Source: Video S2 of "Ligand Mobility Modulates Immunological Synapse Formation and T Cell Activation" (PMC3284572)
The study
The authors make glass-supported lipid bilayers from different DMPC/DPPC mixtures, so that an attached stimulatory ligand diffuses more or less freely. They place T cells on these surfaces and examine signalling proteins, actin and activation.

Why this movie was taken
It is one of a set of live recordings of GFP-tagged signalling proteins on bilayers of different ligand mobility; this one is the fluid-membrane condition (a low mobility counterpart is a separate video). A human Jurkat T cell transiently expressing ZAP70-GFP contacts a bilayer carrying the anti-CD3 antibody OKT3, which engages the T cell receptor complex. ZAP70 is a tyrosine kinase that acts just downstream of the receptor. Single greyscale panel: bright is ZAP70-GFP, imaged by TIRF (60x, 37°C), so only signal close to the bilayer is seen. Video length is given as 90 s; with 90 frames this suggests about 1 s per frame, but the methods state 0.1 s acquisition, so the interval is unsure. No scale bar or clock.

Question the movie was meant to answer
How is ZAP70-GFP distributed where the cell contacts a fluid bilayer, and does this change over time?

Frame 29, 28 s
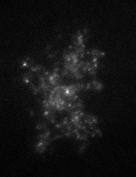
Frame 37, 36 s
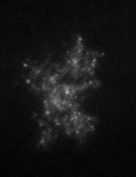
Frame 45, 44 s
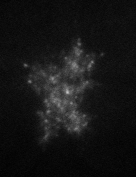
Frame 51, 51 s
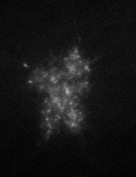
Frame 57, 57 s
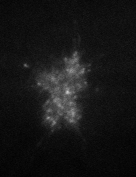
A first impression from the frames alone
The still central cluster may sit where the contraction converges, not on an anchor. Seen: from about 28 s the upper tract, lower lobes and flank clusters move inward, and displacement looks larger with distance from the middle. The inner flank punctum travels far, along a line pointing roughly at the central punctum, the lower right patch moves less, and the cluster just above the centre barely moves. The final contact is centred close to the central punctum. Inference: this resembles a sheet contracting about a fixed point, so a fully mobile cluster there would also look still. The notes read stillness as anchorage, which this geometry does not need. The lag of the outer flank puncta is a real exception and is reported separately.

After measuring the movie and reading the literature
Still bright cluster lies near the contraction's convergence point
In one T cell the signalling clusters are drawn inward towards a slow-moving middle zone, and the one bright cluster that stays put lies in that zone but slightly off its centre, so its stillness neither proves nor rules out that it is anchored.

When this Jurkat T cell pulls in its contact on a fluid anti-CD3 bilayer, ZAP70 clusters are carried inward and the contact shrinks to a compact centre. One bright central cluster stays put. Is it held, or does it merely sit where motion converges? The evidence is one punctum in one cell.

The proposed test partly fails, and that comes first. A linear inward field predicts that the punctum drifts about 4 px left; it did not. Predicting from its immediate ring of neighbours still gives 2.6 px, with a block-bootstrap interval excluding zero, and the punctum makes only 0.13 of that movement, second lowest of 14 core tracks. A field with a slow core predicts 0.8 px, whose interval also excludes zero. The convergence point is near, not on, the punctum: tracks place it 5 px away, and the slow-core fit places it 3-7 px left in 4 of 4 windows.

On the other side, the inward field fits imperfectly everywhere. The punctum's misfit ranks second, first and second smallest of 14 core tracks under the linear, ring and slow-core fields. Other core clusters also move less than predicted, and inward speed falls from 0.33 px/frame at 35-50 px to 0.02 near the centre. So its stillness is unremarkable for a slow core, but somewhat greater than any fitted field predicts. I put passive residence at 0.55 and some anchorage at 0.35. An anchor that itself creates the slow core would look the same.

The basic observation largely holds: the punctum moves 0.66 px from frame 29 while outer clusters move mostly 8-25 px, and the inner-flank punctum heads almost straight for it. The lower right patch does not move less (13-25 px), and the cluster above-left moves 3.9 px. Synthetic contractions confirmed that the methods recover known zeros and distinguish pinned from carried spots.

The other movies do not replicate it: 0 of 5 contain an equivalent case, and both other fluid movies lack a constrained convergence point.

The paper draws converging ZAP70 tracks, apparently for this cell, and reports stronger actin contraction on fluid membranes, but in what I read does not discuss the convergence point or the still cluster. Slowing of actin towards the synapse centre is published. That actin drives the motion here is inference, as actin is not imaged. What remains is a caution that stillness alone is weak evidence of anchorage, and an undecided test.

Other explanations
1. Weakly anchored or substrate-stuck cluster (about 0.35). For: stiller than all three fitted fields predict, by 0.7-3 px; a truly stuck punctum exists on the outer flank of this cell (0.9 px). Against: the excess shrinks below 1 px with a slow core, within the misfit of other core tracks; it moved 2.9 px in the first 25 frames. An anchor could also itself create the slow core.
2. Central accumulation zone (cSMAC) in which arriving clusters stop: the likely biological identity of the slow core and compatible with the favoured reading; no TCR or OKT3 label to test it.
3. Stage drift or tracking artefact (below 0.03): two still landmarks, controls passed.
4. Bright debris or bilayer defect (about 0.05): early movement and contrast falling from 97 to 24 speak against, though bleaching could also lower contrast.

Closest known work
Nearest, opened: PMC2912367. Jurkat cells on anti-CD3 bilayers: TCR clusters follow actin inward and centripetal actin velocity falls towards the synapse centre. Same: convergent flow with slow centre. Differs: actin measured; no test of whether a still central cluster needs an anchor. What is left as new: only the single-cell test of one still ZAP70 punctum against the fitted inward field.
PMC5778112 (opened): in Jurkat cells on anti-CD3 actin flow is fastest at the edge and slows to a central low-actin region. Differs: actin, not ZAP70.
PMC3284572 (source, opened): converging ZAP70 tracks.
PMC5560663 (abstract only): actomyosin arcs in cluster transport. PMC3290643 could not be opened and is not used.

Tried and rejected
Uniform linear contraction as sole rule: R2 0.65 overall but misses core clusters. Slow-core model as a clear winner: rejected, its fit cost is lower in 1 of 4 windows and slightly higher in 3. Local linear track fits within 20-25 px: zero unconstrained. Linear misfit as proof of anchorage: rejected because 12 of 14 core tracks fit the linear field worse than the punctum. Point bootstrap of overlapping PIV patches gave over-narrow CIs; spatial-block bootstrap used. Other movies: zero unconstrained except S3. One search for a fixed-point treatment of synapse contraction found nothing relevant. Tests that cannot be run here: actin imaging, labelled OKT3, more cells.

